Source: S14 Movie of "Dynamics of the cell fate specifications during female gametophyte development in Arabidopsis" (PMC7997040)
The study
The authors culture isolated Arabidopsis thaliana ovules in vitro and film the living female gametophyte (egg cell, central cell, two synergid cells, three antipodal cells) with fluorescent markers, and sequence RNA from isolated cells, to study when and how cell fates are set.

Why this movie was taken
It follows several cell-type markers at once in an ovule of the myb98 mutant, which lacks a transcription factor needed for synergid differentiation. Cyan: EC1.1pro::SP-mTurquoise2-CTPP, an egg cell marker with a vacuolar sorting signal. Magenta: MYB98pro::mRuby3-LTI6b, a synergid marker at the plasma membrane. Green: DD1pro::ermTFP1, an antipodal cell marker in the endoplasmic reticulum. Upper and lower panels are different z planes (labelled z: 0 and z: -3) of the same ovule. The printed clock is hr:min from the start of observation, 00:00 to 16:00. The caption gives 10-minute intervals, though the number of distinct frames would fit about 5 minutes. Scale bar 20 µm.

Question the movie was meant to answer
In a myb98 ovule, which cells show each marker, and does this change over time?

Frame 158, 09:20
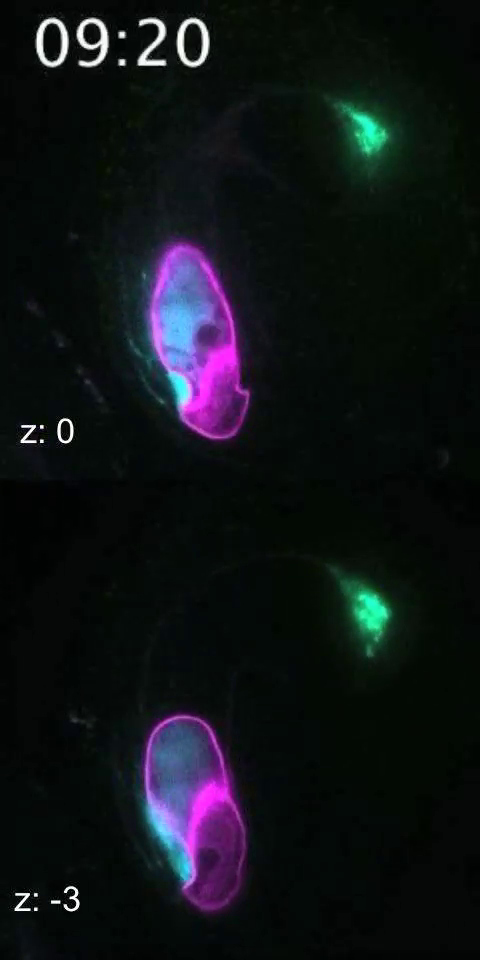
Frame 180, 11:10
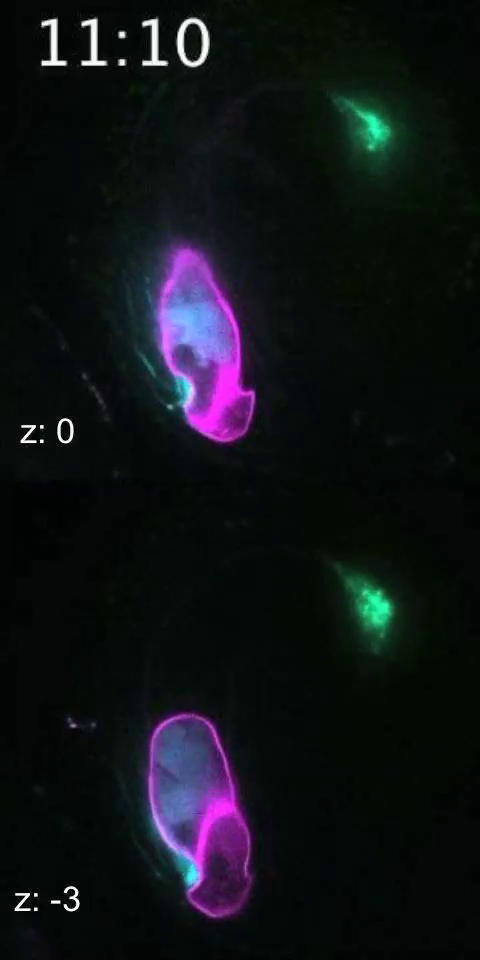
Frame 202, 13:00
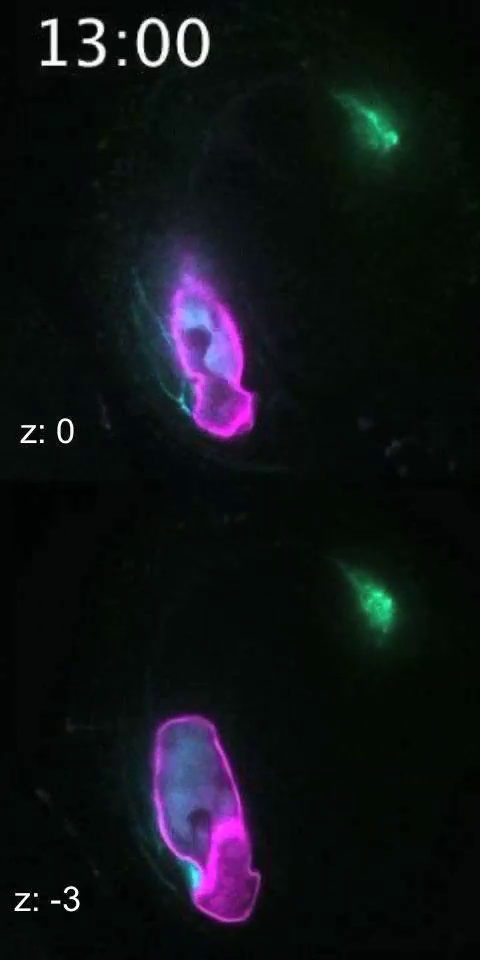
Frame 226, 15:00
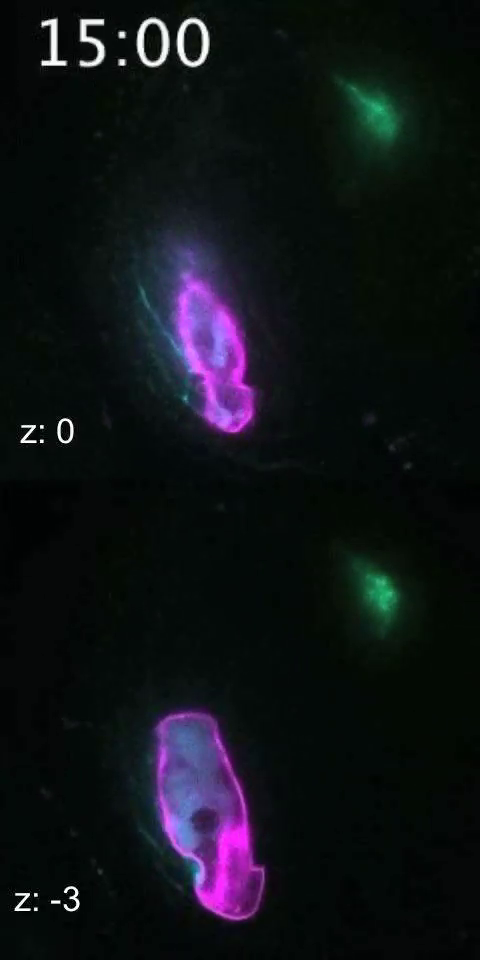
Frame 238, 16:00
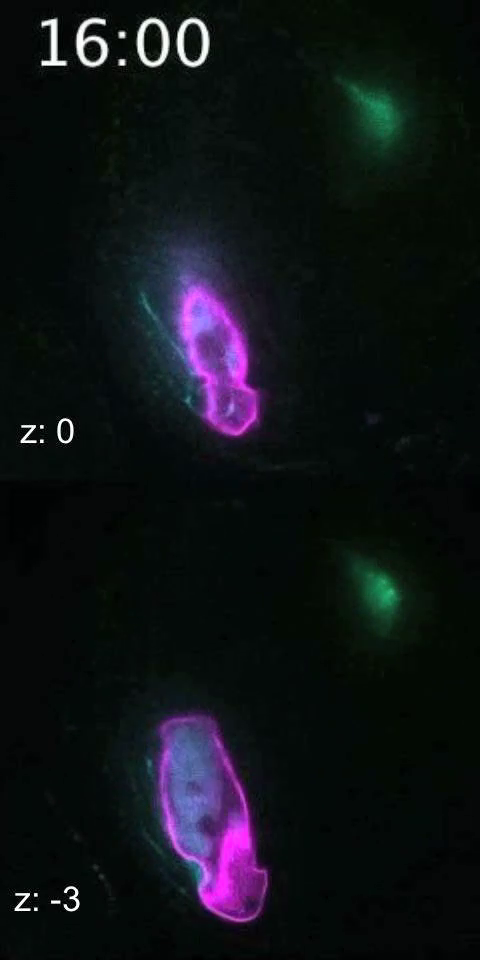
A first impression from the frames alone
A nucleus-sized body roams the mixed-identity cell instead of settling at an egg or synergid position. Seen: a sharp round body excluding EC1.1 lies by the egg-side wall at 07:40, on the neighbour's side at 08:40-09:30, centrally at 10:00, near the micropylar cytoplasm at 10:30-12:00, in mid-cell at 14:10, lower at 15:00 and in mid-cell again at 15:30. At 14:10 it is angular and joined to a dim strand, as if pulled. Established: mature egg and synergid nuclei have characteristic, opposed positions. Inference: if this is the nucleus, mixed expression comes with failed nuclear anchoring, possibly because competing egg and synergid cytoskeletal programmes are both incomplete.

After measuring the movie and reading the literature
Nucleus-like body wanders in half-egg, half-synergid mutant cell
In one mutant helper cell that switches on an egg gene, a dark body about 7 µm wide, most likely the nucleus, keeps moving through the middle of the cell for over eight hours; the paper already reports wandering nuclei in this mutant.

A normal synergid keeps its nucleus towards the micropyle, with a large vacuole at the other end. In this myb98 ovule one synergid also makes an egg reporter that is sorted to the vacuole, so whatever is not vacuole appears dark. The first reader saw a round dark body wander there. In this 1 cell it does.

Across 50 of 51 images, 07:40-16:00, a disc 6.6-7.1 µm wide when roundest moves with a median step of 2.9 µm per 10 minutes, up to 8.4 µm, while the cells' outline moves 0.32 µm. Both planes place it within 2 µm of each other in 16 of 18 time points, so it is one body. It shuttles in a central band, 0.40-0.61 of the outlined pair's length, and does not visit the ends. It was also not parked near the micropyle from 10:30 to 12:00. Images are 10 minutes apart, each shown twice.

What it is, and why it moves, cannot be tested here: S14 has no nuclear, tonoplast or actin marker. The nucleus is the best reading, since a single persistent disc with strands in a labelled vacuole fits it. Against this, labelled nuclei in S8 and S9 measure only 3.9-5.4 µm; a cytoplasmic shell could explain the gap but was not shown.

The roaming is published. Fig 4 and the text say that myb98 nuclei move around, blame dynamic vacuoles, and suggest the movement promotes egg gene expression; the replies to reviewers say the nucleus moves around the centre of the cell. In the movies, 2 of 2 S9 nuclei take larger steps (1.2 and 1.5 µm) than 2 of 2 wild-type S8 nuclei (0.8 and 0.6 µm), from one ovule each. But their axial ranges overlap: 7.4 and 10.1 against 6.3 and 7.3 µm after drift correction, and the central 90% is no clearer. Wild-type nuclei are therefore not still.

S14 adds one thing: movement in a cell visibly carrying both markers, with steps about twice those in S9. Marker, age, plane and tracking differ, so this is not evidence that mixed identity causes it. The reader's anchoring and cytoskeleton account is untested, and the one internal control, the sister cell, failed because its nucleus cannot be told from vacuoles. This is best taken as another example of a reported phenotype.

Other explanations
1. An unlabelled vacuole or other compartment, about 10%. For: disc larger than labelled nuclei; the neighbour shows shifting patches and rings that may be vacuoles. Against: the surrounding vacuole is itself labelled; one disc with strands.
2. Several cytoplasmic pockets linked into one track, about 5%. For: 10-min gaps, steps up to 8.4 µm, hand-corrected points, extra dim patches. Against: planes agree within 2 µm in 16 of 18 time points.
3. Drift, under 1%: outline step 0.32 µm against 2.9 µm.
4. Mixed identity itself causes the movement, about 8%; a causal claim that can hold together with the best reading. For: larger steps than in S9. Against: S9's identity status is unknown, both its nuclei move, and marker, plane, age and tracking differ; 1 cell.

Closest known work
PMC7997040 (source; opened, passages and figures): nearest. Same mutant, cell type, roaming, vacuole link and mixed-identity idea. Left as new: the movement seen in 1 cell visibly carrying both markers, with larger steps than in S9.
PMC10980338 (opened, passages; a commentary on Susaki 2023, which I did not open): actin and directed transport in synergids; the passages read do not cover myb98 nuclei.
PMC4221737 (opened, passages): F-actin-dependent sperm nucleus migration at fertilization; a different nucleus and stage.
PMC9513470 (search opening only): tonoplast pumps and nuclear localization in the female gametophyte.

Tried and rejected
Sister cell: dark bodies near its micropylar end cannot be told from vacuoles. S7: nuclear and membrane signals share magenta and saturate. S11, S13: synergid saturated or unclear. Before 07:40 the filter locks on to a cell edge, so no track. Total range as a measure of roaming: does not clearly separate S9 from S8 even after drift correction; my earlier dismissal of the S8 range as drift alone was only partly right (8.9 and 8.0 µm raw, 7.3 and 6.3 corrected). Position as a fraction of the single cell's length: not measured; the outline includes both cells.

